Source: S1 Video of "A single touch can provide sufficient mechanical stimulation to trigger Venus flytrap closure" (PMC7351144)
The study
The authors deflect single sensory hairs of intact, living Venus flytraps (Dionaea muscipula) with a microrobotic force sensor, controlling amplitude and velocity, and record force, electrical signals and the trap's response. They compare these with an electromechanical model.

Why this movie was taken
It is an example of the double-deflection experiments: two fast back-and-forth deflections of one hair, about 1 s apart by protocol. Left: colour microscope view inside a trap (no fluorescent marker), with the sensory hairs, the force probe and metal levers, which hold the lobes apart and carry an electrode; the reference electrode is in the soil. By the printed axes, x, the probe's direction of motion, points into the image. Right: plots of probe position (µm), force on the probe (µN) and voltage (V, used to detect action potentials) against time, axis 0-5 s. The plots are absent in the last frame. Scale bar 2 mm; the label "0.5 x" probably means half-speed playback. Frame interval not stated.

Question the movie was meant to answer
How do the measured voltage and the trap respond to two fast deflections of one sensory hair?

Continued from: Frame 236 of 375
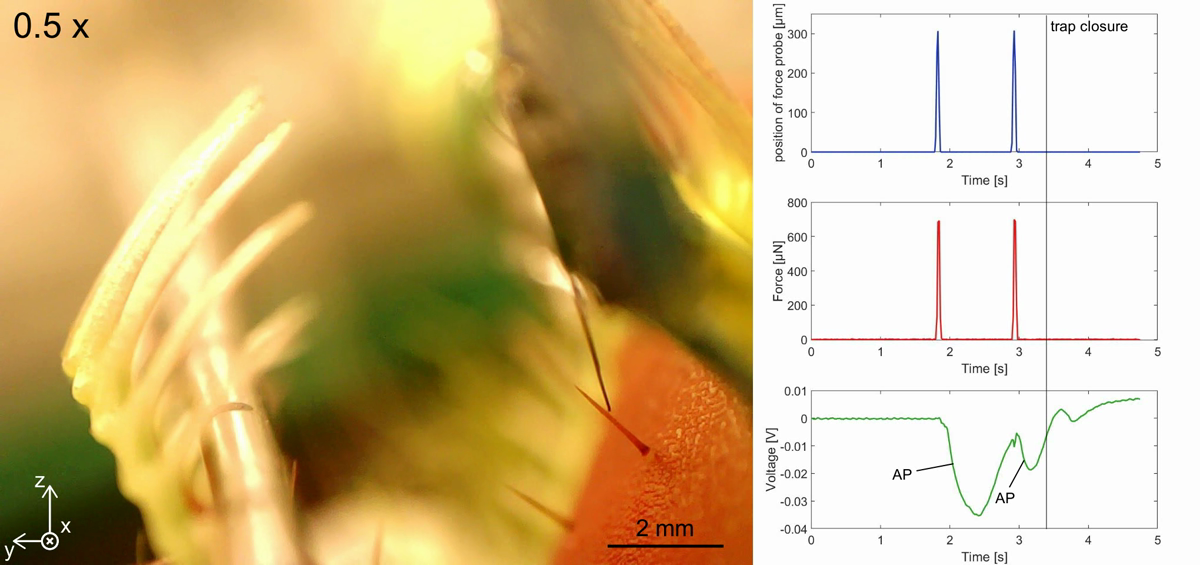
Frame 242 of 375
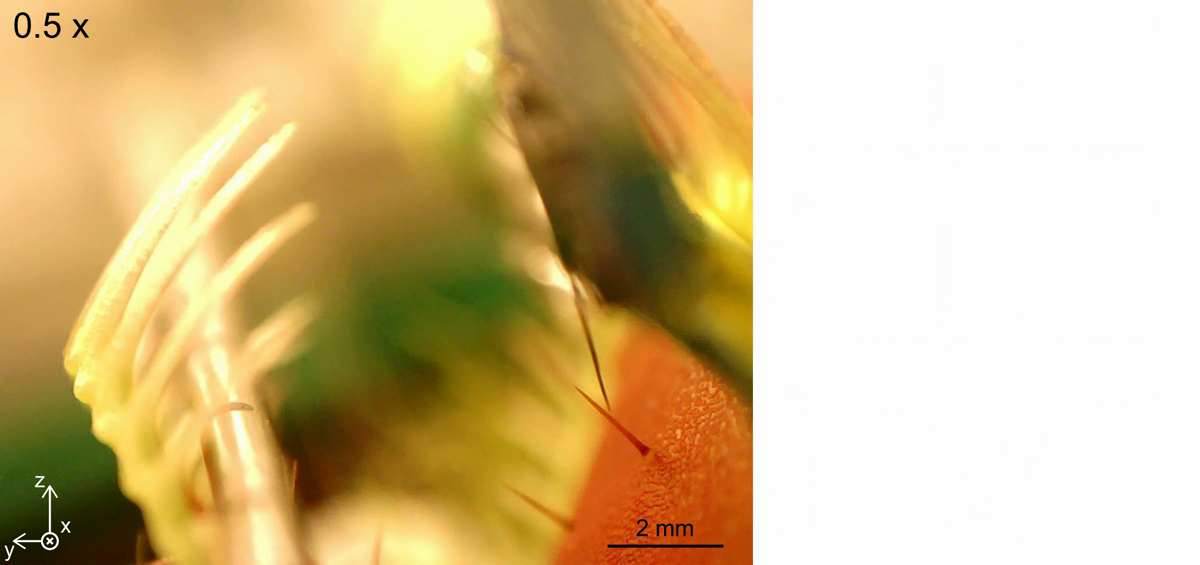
The unprobed lobe is still closing: over the last eighth of a second its tooth tips have moved inward by about 0.07 mm and their bases by about 0.03 mm. That is about 0.6 mm/s at the tips, well below the fast swing but not slower than just before, so the lobe has not yet come to a balance with its lever, which is almost still. Free traps, in other work, reach the closed state in a median of about 0.4 s and then continue much more slowly as water flow damps the lobes (PMC4902084). The remaining gap therefore probably reflects the restraint, while the slow movement itself may be normal late closure.

The probed hair stays straight, and a narrow gap now separates its shaft from the probe tip, as expected if its lobe carries it away. Before the traces end near 4.85 s, the voltage flattens around +7 mV, with no third push and no further action potential. Movement thus continued without new spikes, which fits two electrical signals committing the trap to a mechanical process that then runs by itself. The flat level could be lasting hyperpolarisation or a shifted electrode; with the plots gone, a return to baseline cannot be checked.

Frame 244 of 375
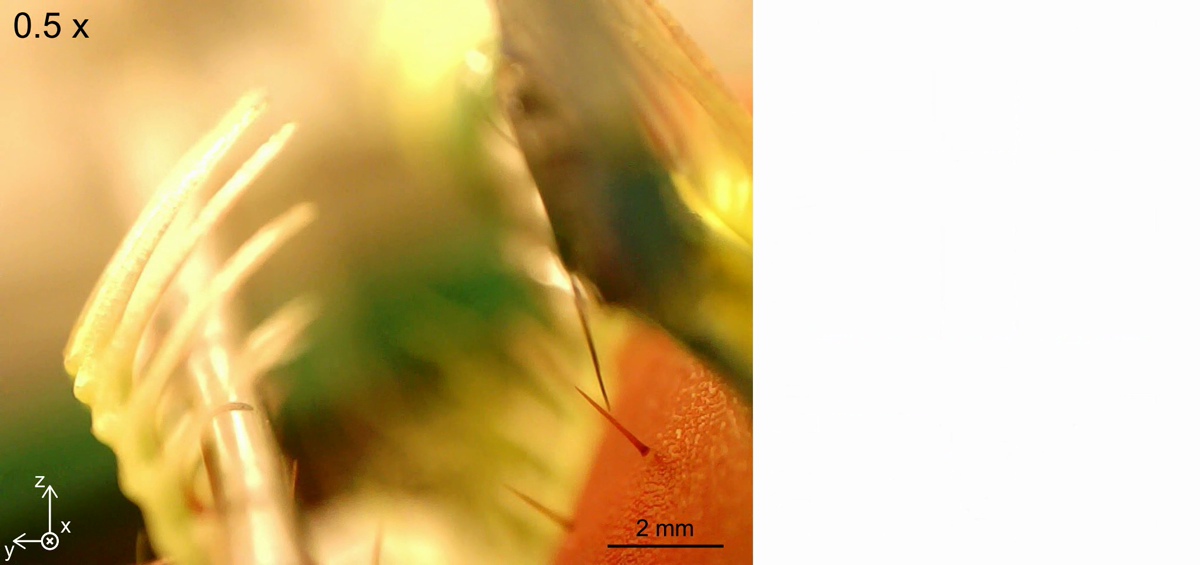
The trap gives no new information here: the camera picture is the same one as just before, so the unchanged lobe margin, teeth and hair do not show that closing has paused. At its recent speed of about 0.6 mm/s the unprobed lobe would have moved its tooth tips by only about 0.03 mm in this time.

The probed hair remains straight beside the probe, with no sign of a new deflection. With no voltage trace, the cells' electrical state is now unknown.

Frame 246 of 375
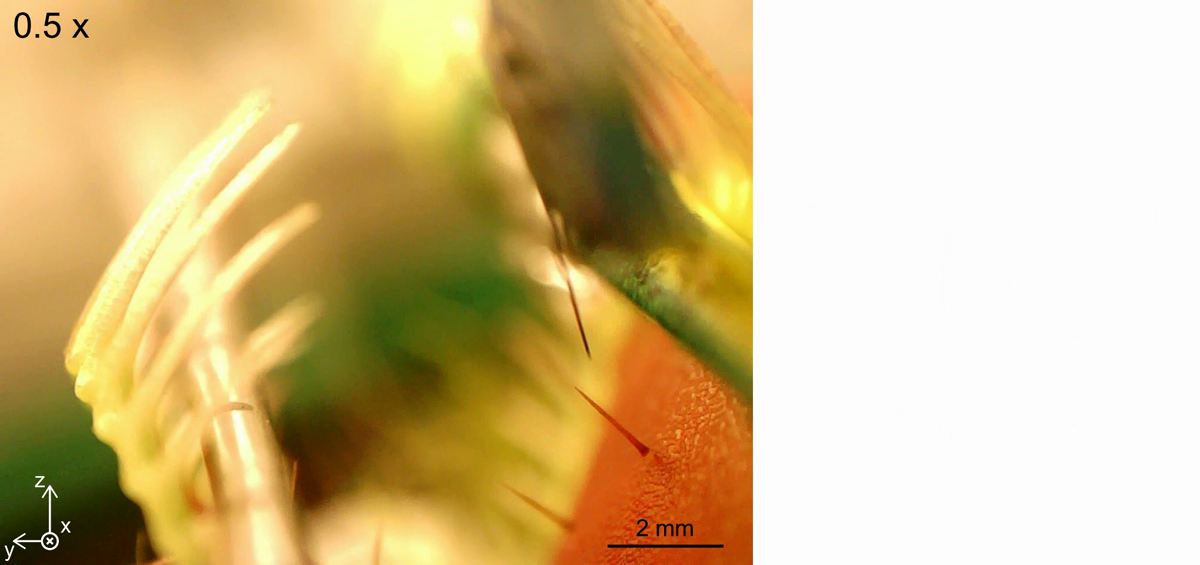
The unprobed lobe keeps closing at about 0.5 mm/s while the force probe is withdrawn: its tooth tips move inward by about 0.07 mm and their bases by about 0.025 mm. The probe tip retreats about 1 mm between successive camera pictures, an eighth of a second apart. That is roughly 8 mm/s, similar to the speed of the stimulating push, and the lobe's smooth progress gives no sign of skipped time.

The probed hair stays straight and shifts by no more than about 0.015 mm, along with its base, so it does not spring back. A gap had already opened between shaft and probe as the lobe moved, so this absence of recoil is no test of an earlier preload. The sensory cells are probably close to their unstretched state, and closing evidently needs no continuing contact with the hair. Water shifts and released wall stress probably carry it on.

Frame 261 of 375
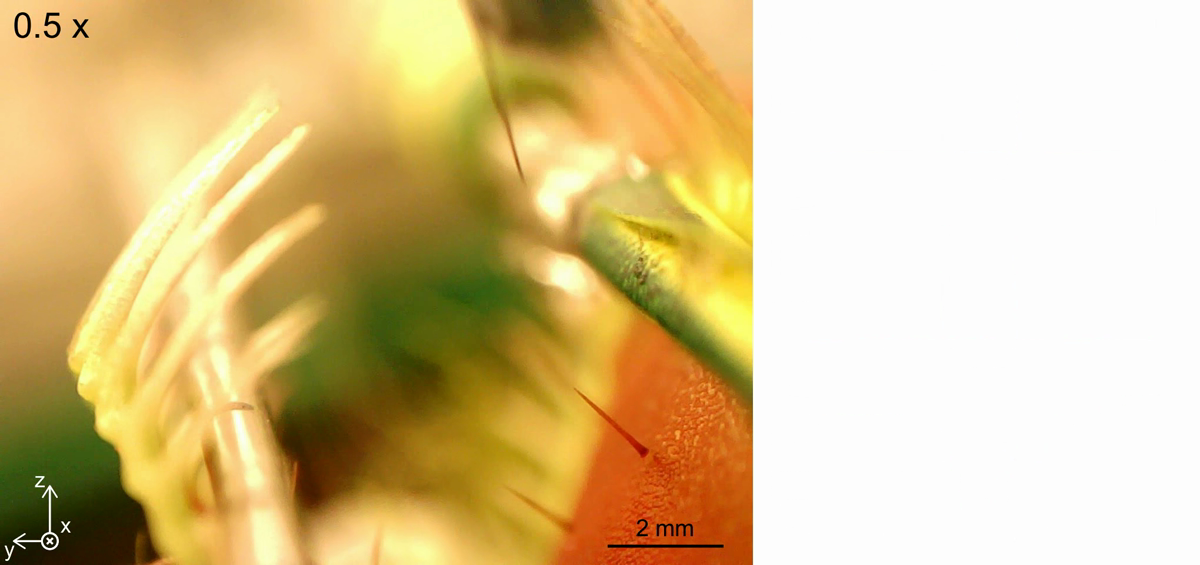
The trap keeps closing slowly with nothing touching the hair. Over about 0.4 s the unprobed lobe's tooth tips move inward by about 0.16 mm and their bases by about 0.06 mm, so the margin is still turning inward, while its lever moves by only about 0.01 mm. The tips now travel at about 0.4 mm/s, a little slower than before. The decline is smooth, as expected if uneven tissue strain is being damped by water moving through the lobe and by the restraint.

The probe withdraws steadily by another 3 mm or so, at about 6–11 mm/s. The probed hair keeps its straight shaft and angle, and shifts with its base by only about 0.02 mm, so the probed lobe is still moving very slightly in this view. Its sensory cells show no sign of renewed stretch, so the closing probably continues from the earlier commitment rather than a new touch, although further action potentials cannot be excluded without a voltage trace.

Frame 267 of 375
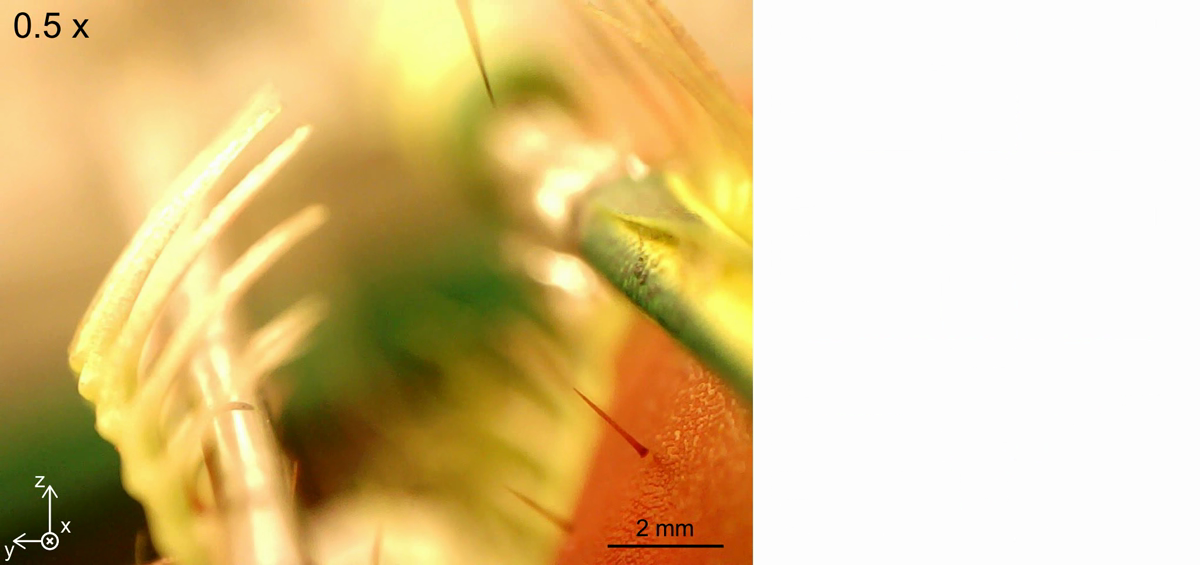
The trap is still closing, more slowly: the unprobed lobe's tooth tips have moved about 0.04 mm further inward and their bases about 0.015 mm in roughly an eighth of a second. The tips are down to about 0.3 mm/s, in line with the steady slowing so far, so this is continuous creep rather than a sudden step. The lever is almost still, so the margin is curling past it as water and wall stress finish redistributing.

The probe retreats another 1.4 mm or so. The probed hair and its base shift by less than 0.01 mm, so the sensory cells show no sign of new stretch. The lobe shows no relaxation outward, which is expected: in other work, reopening takes hours (PMC9353449), whereas the electrical signals that started closure last about a second.

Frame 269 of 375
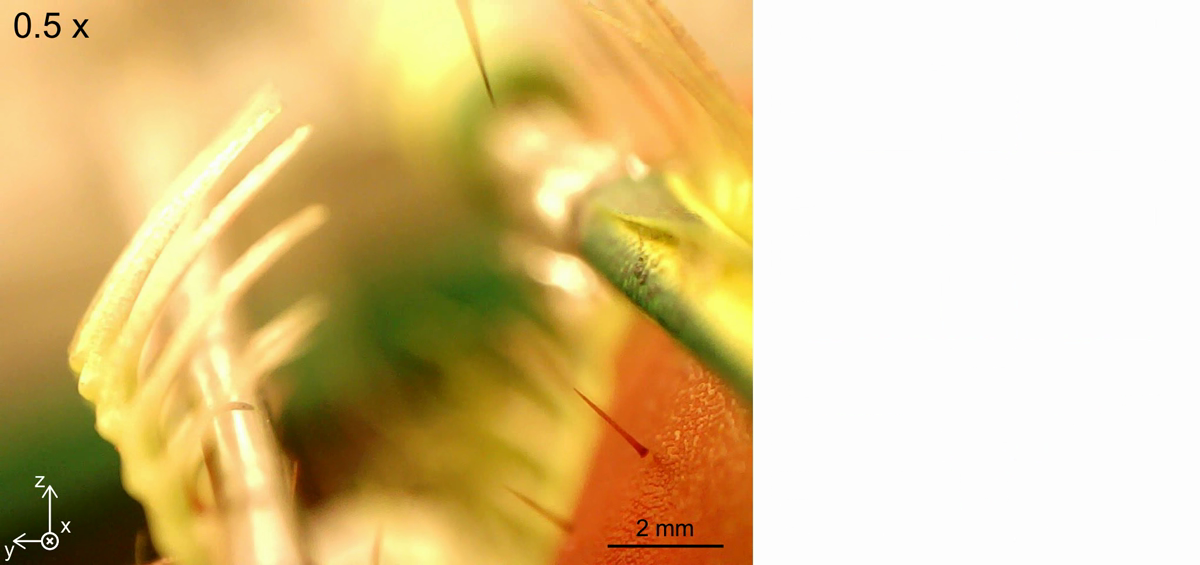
The trap adds nothing new here: the camera picture has not been refreshed, so the unchanged lobe margin, teeth, hair and withdrawn probe do not show that closing has stopped. At its recent pace the unprobed lobe would move its tooth tips by only about 0.015 mm in this time. The hair shows no sign of a new touch, and without a voltage trace the trap's electrical state remains unknown.

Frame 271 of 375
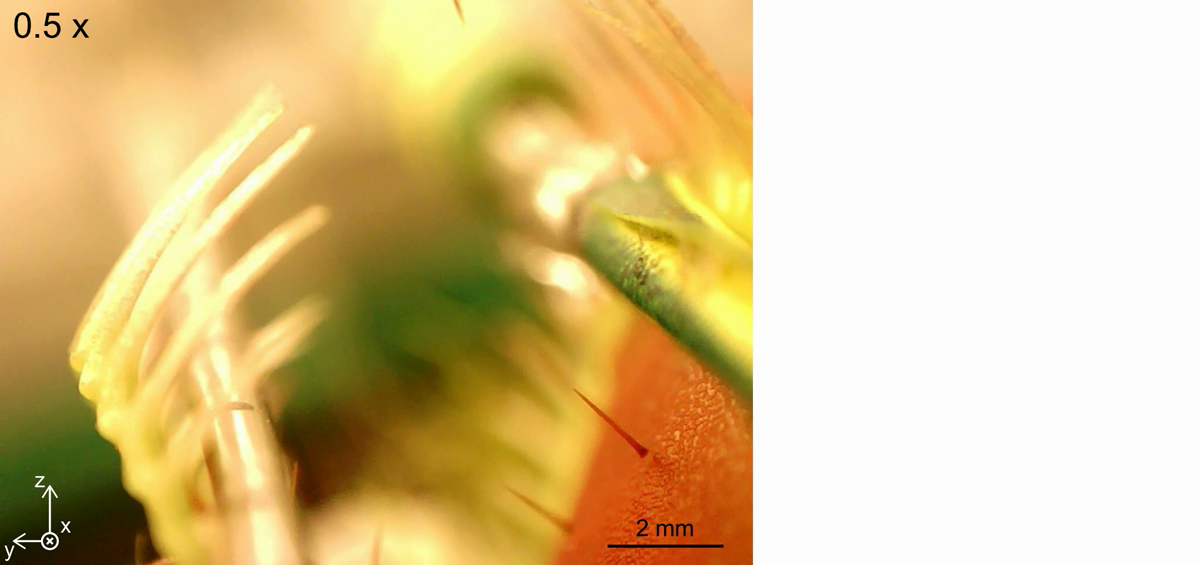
The unprobed lobe continues its slow closing: its tooth tips advance by about 0.035 mm and their bases by about 0.015 mm in roughly an eighth of a second. Neighbouring teeth share the movement, and the trap's surroundings stay fixed, so the lobe is moving and not the view. At nearly 0.3 mm/s the tips are close to their previous pace, and the margin is probably still turning in under uneven tissue strain against an almost stationary lever.

The probe retreats another 1.5 mm or so over the same time. The probed hair keeps its angle and straight shaft with the probe far away, so its sensory cells show no sign of new stretch. Redistributing water and relaxing walls could probably sustain the movement without a fresh touch, though electrical activity remains unmeasured.

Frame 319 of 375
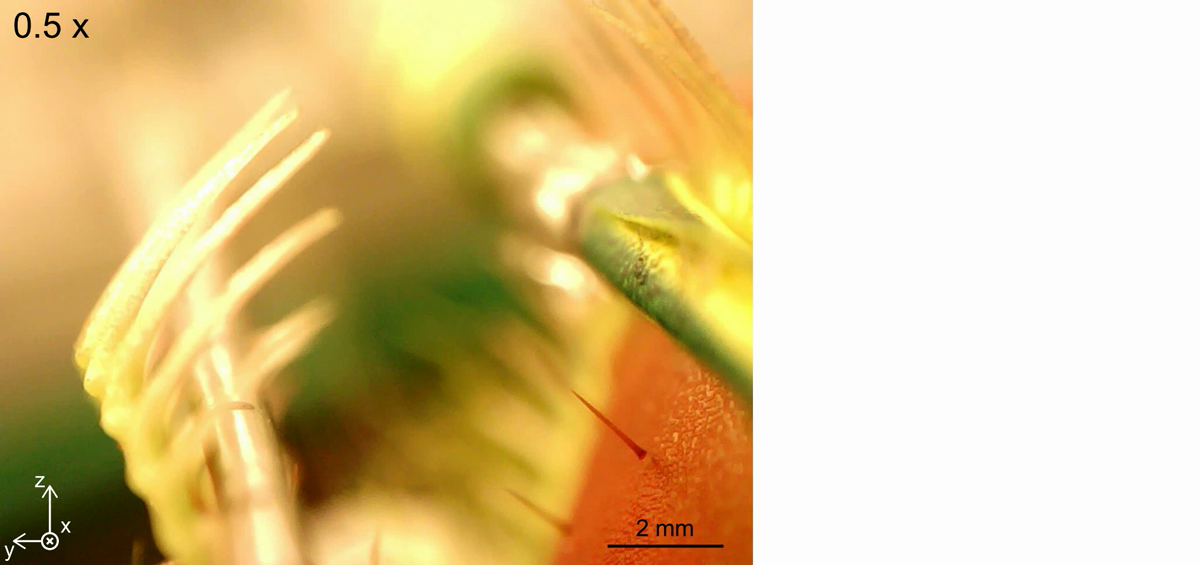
The unprobed lobe continues to close slowly: over about 1.1 s its tooth tips have moved about 0.3 mm inward and slightly downward, and their bases about 0.1 mm. The tips slow from about 0.3 to 0.2 mm/s. Because the tips travel further than the bases, the margin is still turning inward, probably as water shifts between tissue layers and walls yield under stored stress.

The lever beside this lobe has moved by only about 0.01–0.02 mm, so the margin is curving past its contact with the lever rather than pushing it along. The restraint limits closure without locking the margin.

The probe has left the view, and the probed hair keeps its straight shaft. Hair and base drift together by about 0.04 mm while the trap's surroundings stay fixed, so the probed lobe is also creeping, at roughly an eighth of the speed of the opposite tooth tips. The hair's sensory cells show no sign of a new touch, and the two earlier spikes probably suffice for this continued movement, although further action potentials cannot be excluded without a voltage trace.

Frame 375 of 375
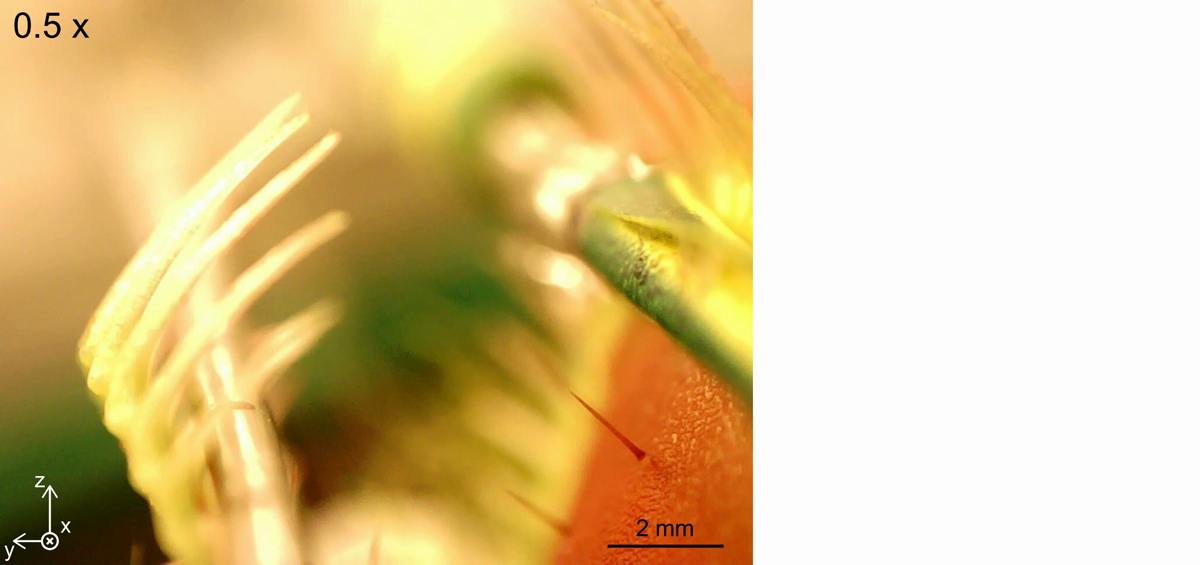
The unprobed lobe is still closing slowly at the end of the movie. Over about 1.4 s its tooth tips have moved another 0.24 mm inward and slightly down, their bases about 0.06 mm, and its lever only about 0.01 mm. The margin is therefore still curling in past its restraint, probably as water shifts between tissue layers and stressed walls yield. The tips have slowed to about 0.15 mm/s but have not stopped; the last few frames repeat one picture and cannot show an end.

The probed hair and its base drift together by about 0.03 mm toward the interior of the trap, so the probed lobe is also creeping very slightly rather than the hair bending. With the probe gone, no new touch is visible.

Overall, two similar pushes 1.1 s apart evoked two spikes, the second smaller, and closure began about 0.5 s after the second push. This supports a short-lived memory of the first touch, probably carried by calcium, although one trap cannot show that both spikes were needed. The levers probably prevent a full snap.

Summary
A sensory hair works as a lever. In other work, bending stretches sensory cells near its base, probably opening mechanosensitive channels that trigger an action potential across the trap. The trap stayed electrically and mechanically quiet until about 1.8 s, when a 0.1 s, roughly 300 µm push evoked a slow spike that peaked near −35 mV at 2.4 s. The lobes stayed open. A matching push at 2.93 s, before recovery was complete, evoked a second spike peaking near −18 to −19 mV at 3.2 s. The unprobed lobe had moved inward by about 0.05 mm at the authors' closure mark, near 3.4 s. Its tooth tips peaked at about 3 mm/s near 3.9 s, pushed-along lever included, then slowed smoothly to about 0.6 mm/s at 4.7 s and 0.15 mm/s by the end, travelling roughly 3 mm in all. The lever was displaced by about 0.5 mm, mostly within the first half second. The probed lobe moved only about 0.2 mm in this view, enough to draw the hair clear of the probe. Calcium left from the first spike probably added to that from the second, while water shifts and stored stress drove the movement. Calcium and water were not measured.

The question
Each fast deflection was followed by one action potential, and closure began about 0.5 s after the second push. Frames 135–160 show the first spike with the lobes still open, frames 166–176 the second push and its smaller spike, frame 185 the closure mark and first movement, and frame 236 the inward swing. For this trap, the movie answers clearly how voltage and trap responded. It answers only partly why: it cannot show that both spikes were needed, because there is no single-push control and the first spike was watched for only about 1 s before the second push. In the same study's S3 video, one slow deflection of a hair gave two spikes before closure, which fits the trap counting spikes rather than touches. The levers prevent judging the speed and extent of a free closure.

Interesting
1. The second spike was about half as deep, although the two forces nearly matched (about 690 and 700 µN). The tissue was probably partly refractory, so closure may not need a full-sized second spike. I am fairly sure of the difference, less of its cause: a surface electrode sums many cells, and in the S3 trap the second spike, also within about 1 s of the first, was not smaller. Varying the interval while recording intracellular voltage and a calcium reporter would test this.

2. A 2–3 mV dip accompanied the second push, and a shallow step preceded the first steep fall. These could be receptor potentials, but movement at the electrode or the approaching spike could look similar. A swing of about 4 mV near 3.6–3.8 s, just as the lever moved fastest, suggests that electrode movement alone may produce signals of this size. Confidence is low. Graded subthreshold pushes, with channel blockers and an electrode near the hair base, would help.

3. Closing had a fast phase of about half a second, then a steadily decelerating creep past an almost stationary lever, with no new spike visible before the trace ended near 4.85 s. In free traps a late, slow phase is attributed to water flow damping the hydrated lobes (PMC4902084), and that or viscoelastic wall yielding could explain the creep. I am confident of the creep and its slowing, less of how much the levers shape it. Continuous strain mapping in free and restrained traps, with voltage recording, would separate them.

4. The two lobes moved very unequally. In free traps one lobe often moves before the other, and either the triggered or the untriggered one may lead (PMC4902084). Here the levers, or movement along the line of sight, could equally explain it, so confidence is low. A second view and matched restraints would decide.

